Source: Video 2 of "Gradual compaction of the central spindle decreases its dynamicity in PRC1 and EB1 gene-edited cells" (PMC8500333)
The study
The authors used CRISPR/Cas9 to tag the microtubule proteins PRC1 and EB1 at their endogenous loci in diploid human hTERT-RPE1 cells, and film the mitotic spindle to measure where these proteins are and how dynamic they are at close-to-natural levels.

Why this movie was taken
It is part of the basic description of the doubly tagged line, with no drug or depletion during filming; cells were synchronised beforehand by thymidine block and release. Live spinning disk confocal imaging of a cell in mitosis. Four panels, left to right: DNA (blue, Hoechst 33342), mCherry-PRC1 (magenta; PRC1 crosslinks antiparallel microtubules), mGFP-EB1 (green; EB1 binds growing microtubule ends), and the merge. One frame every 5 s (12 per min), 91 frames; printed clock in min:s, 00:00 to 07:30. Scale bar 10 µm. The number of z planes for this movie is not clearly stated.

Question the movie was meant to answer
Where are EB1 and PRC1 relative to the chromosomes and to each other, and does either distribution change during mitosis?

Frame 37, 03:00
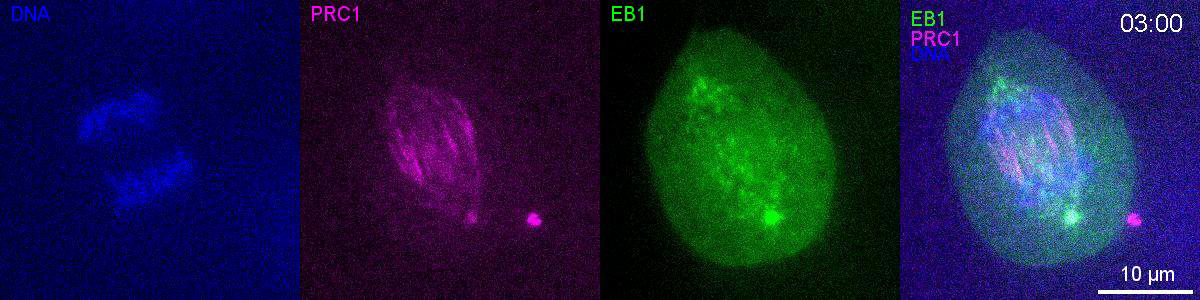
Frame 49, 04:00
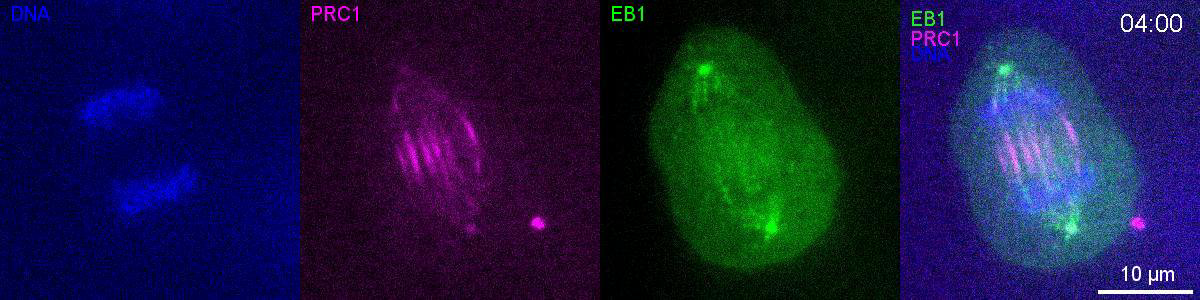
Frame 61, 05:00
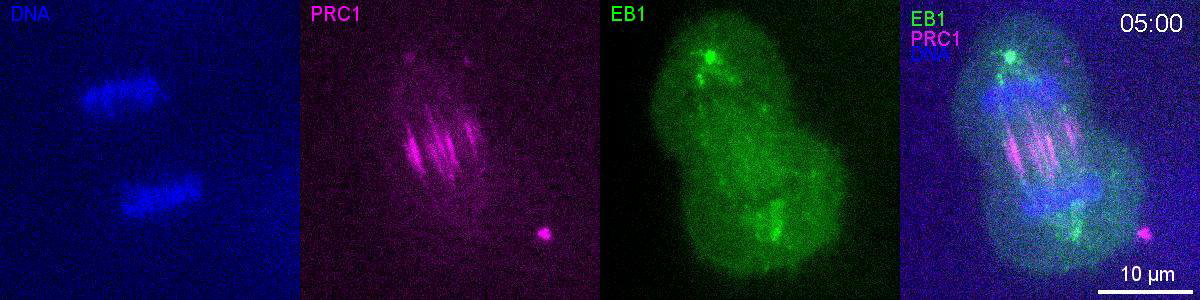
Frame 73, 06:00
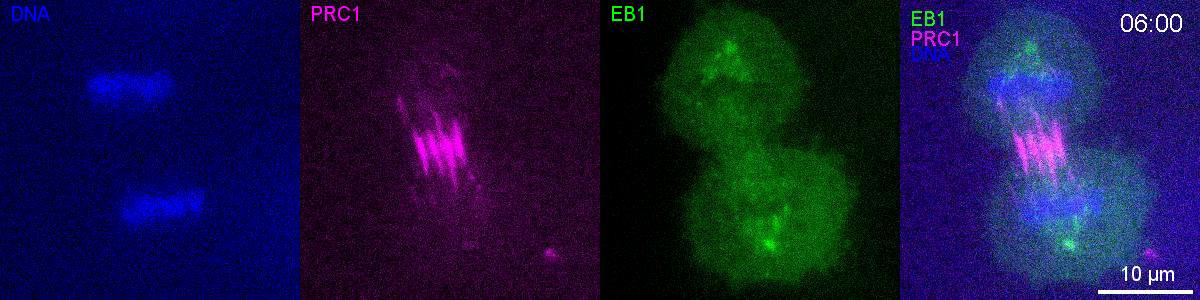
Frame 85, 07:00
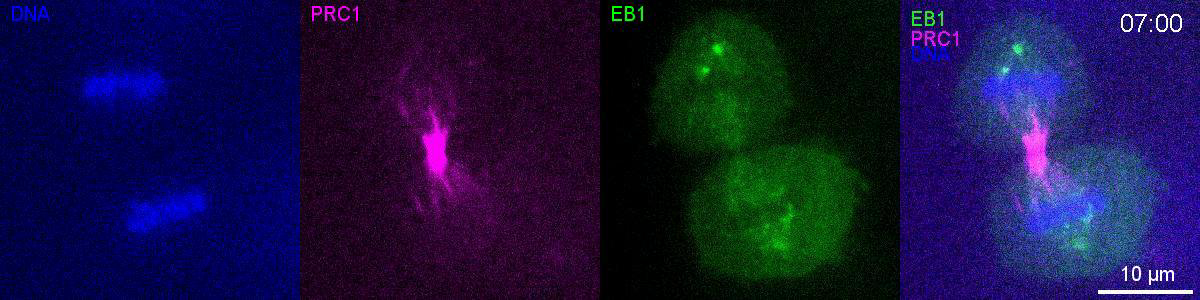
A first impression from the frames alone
PRC1 overlaps keep their length while the spindle slides apart, without a matching EB1 band. Seen: from 03:00 to 06:00 poles and sister sets separate by about 1.5-2 µm per minute, yet each PRC1 segment stays about 4-5 µm long once formed. EB1 stays a broad haze with transient speckles wider than the segments. Established: if elongation comes from antiparallel sliding, an overlap shortens unless its plus ends add polymer at a matching rate, here about 1 µm/min per half-spindle. Inference: slow growth may carry only a weak EB1 cap, growth may be staggered along the bundle, or PRC1 may change its extent along longer overlaps so that its length is not a readout of the true overlap. Pole pulling with little midzone sliding is another possibility.

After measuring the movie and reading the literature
Midzone PRC1 bundles barely shorten as spindle elongates
In one filmed cell, six of six followed PRC1 bundles failed to shorten at anything like the rate at which the spindle poles moved apart, and no EB1 band marked growing microtubule ends there, which fits the known idea of sliding offset by intermittent growth.

First the limits. This is one cell, and the cause was not tested: neither microtubule sliding nor plus-end growth is measured in the movie, and PRC1 length may differ from true overlap.

The reader saw PRC1 segments keep their length while the spindle lengthened, with no matching EB1 band. From 03:00 to about 06:00 the length part largely holds. Sister sets and poles both separate at about 1.8 µm/min. Of six bundles that could be followed, none shortened near that rate; five stayed within ±0.35 µm/min and one lengthened, possibly by merging. Untracked medians fall slightly, from about 5 to 4-4.5 µm. Contrary evidence: the summed PRC1 profile narrows, and with a cell-edge background it does so almost at the sliding rate. After about frame 73 the display clips and bundles fuse, so the claimed range to frame 85 is not supported.

The EB1 part is mostly right. There is no EB1 peak on the PRC1 band, and bright speckles become rare at the centre. Spots of median polar brightness, inserted into the frames, were recovered as well at the centre as elsewhere; dim ones were missed everywhere. EB1 is slightly enriched along the bundles, the two Video 3 cells show comets in the PRC1 zone, and fixed unmodified cells show many midzone speckles. Growth is therefore not absent.

This is not a strong puzzle. Comets run at about 0.15 µm/s (Fig 1E), while the length to make up is about 0.7 µm/min per half-spindle, so net growth of roughly 7% of continuous growth is enough (inference). The reader's own option of staggered growth suffices. Photoactivated tubulin in RPE1 shows midzone sliding that follows elongation, which makes pole pulling alone unlikely, though untested here.

The paper plots the needed curves. Fig 2D, from 17 cells, shows width falling by under 2 µm as chromosomes gain about 7 µm, Fig 3D gives 3.6, 2.6 and 1.8 µm, and the text stresses continuous shortening. Figs 1C and S3G already display broad EB1 beside narrow PRC1. In Video 4, one cell, segments shorten by about 0.7 µm over more than 5 µm of separation. The matching of polymerisation to sliding is stated and explained in fission yeast (PMC9018073), and regrowth is proposed from reconstitution (PMC6616649).

Verdict: a real but ordinary feature, described somewhat too strongly. What is left is whether published narrowing partly reflects bundles coming into register, which one cell cannot decide.

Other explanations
1. PRC1 length is not a readout of overlap (redistribution, staggering, merging); about 25% as main cause. For: PRC1 rises and bundles merge, one track lengthens, summed width depends on background. Against: 5 of 6 tracks are stable, most of them before clustering.
2. Pole pulling with little midzone sliding; about 5%. Not tested here. Against: published RPE1 photoactivation, and blocked elongation when EG5 and KIF4A are both removed.
3. Measurement artefact; about 5% for frames 37-70, dominant after 75. For: clipping, unknown z planes, bundles longer than the paper's mean. Against: synthetic bars recovered.
4. EB1 comets missed in midzone haze. Tested: rejected for spots of median polar brightness; open for dim spots, which are recovered in at most 11% of trials. Immunofluorescence in unmodified RPE1 shows many EB1 speckles across the late-anaphase midzone (Fig S1A), so Video 2 may understate growth there.

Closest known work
Nearest: PMC9018073 (opened, passages), fission yeast. It states that midzone length is roughly constant in anaphase B (citing Hu 2011 and Fu 2009) so net polymerisation and sliding match, and explains this by rescue at midzone edges. Same idea; differs in organism and in tracking single microtubules.
PMC8500333 (source, opened): same cells, width and separation plotted, concludes shortening.
PMC8098747 (opened, passages): RPE1 midzone sliding by photoactivation, EB3 spots counted in the midzone; the passages read do not relate these to overlap length.
PMC6616649 (opened, passages): in vitro PRC1/KIF4A overlaps 3.8 to 2.4 µm; predicts regrowth if outside force shortens overlaps.
PMC5192431, PMC6200392, PMC10634869, PMC13081819: abstracts only.
Left as new: only per-bundle lengths in one cell, which narrow less than the summed profile.

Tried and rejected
Axis-summed width with cell background as bundle length: rejected because haze dominates (-0.9 to -3.6 µm/min by threshold), but reported as contrary evidence. Widths after about frame 73 (apparent 9 µm): clipping and midbody off axis. Pole tracking at frames 20 and 80 misfired; only frames 37-73 used. Bleed-through as the source of EB1 on bundles: too small. Detection bias as the reason for few central speckles: rejected for bright spots, not for dim ones. V4 bundle angle unstable after frame 67.

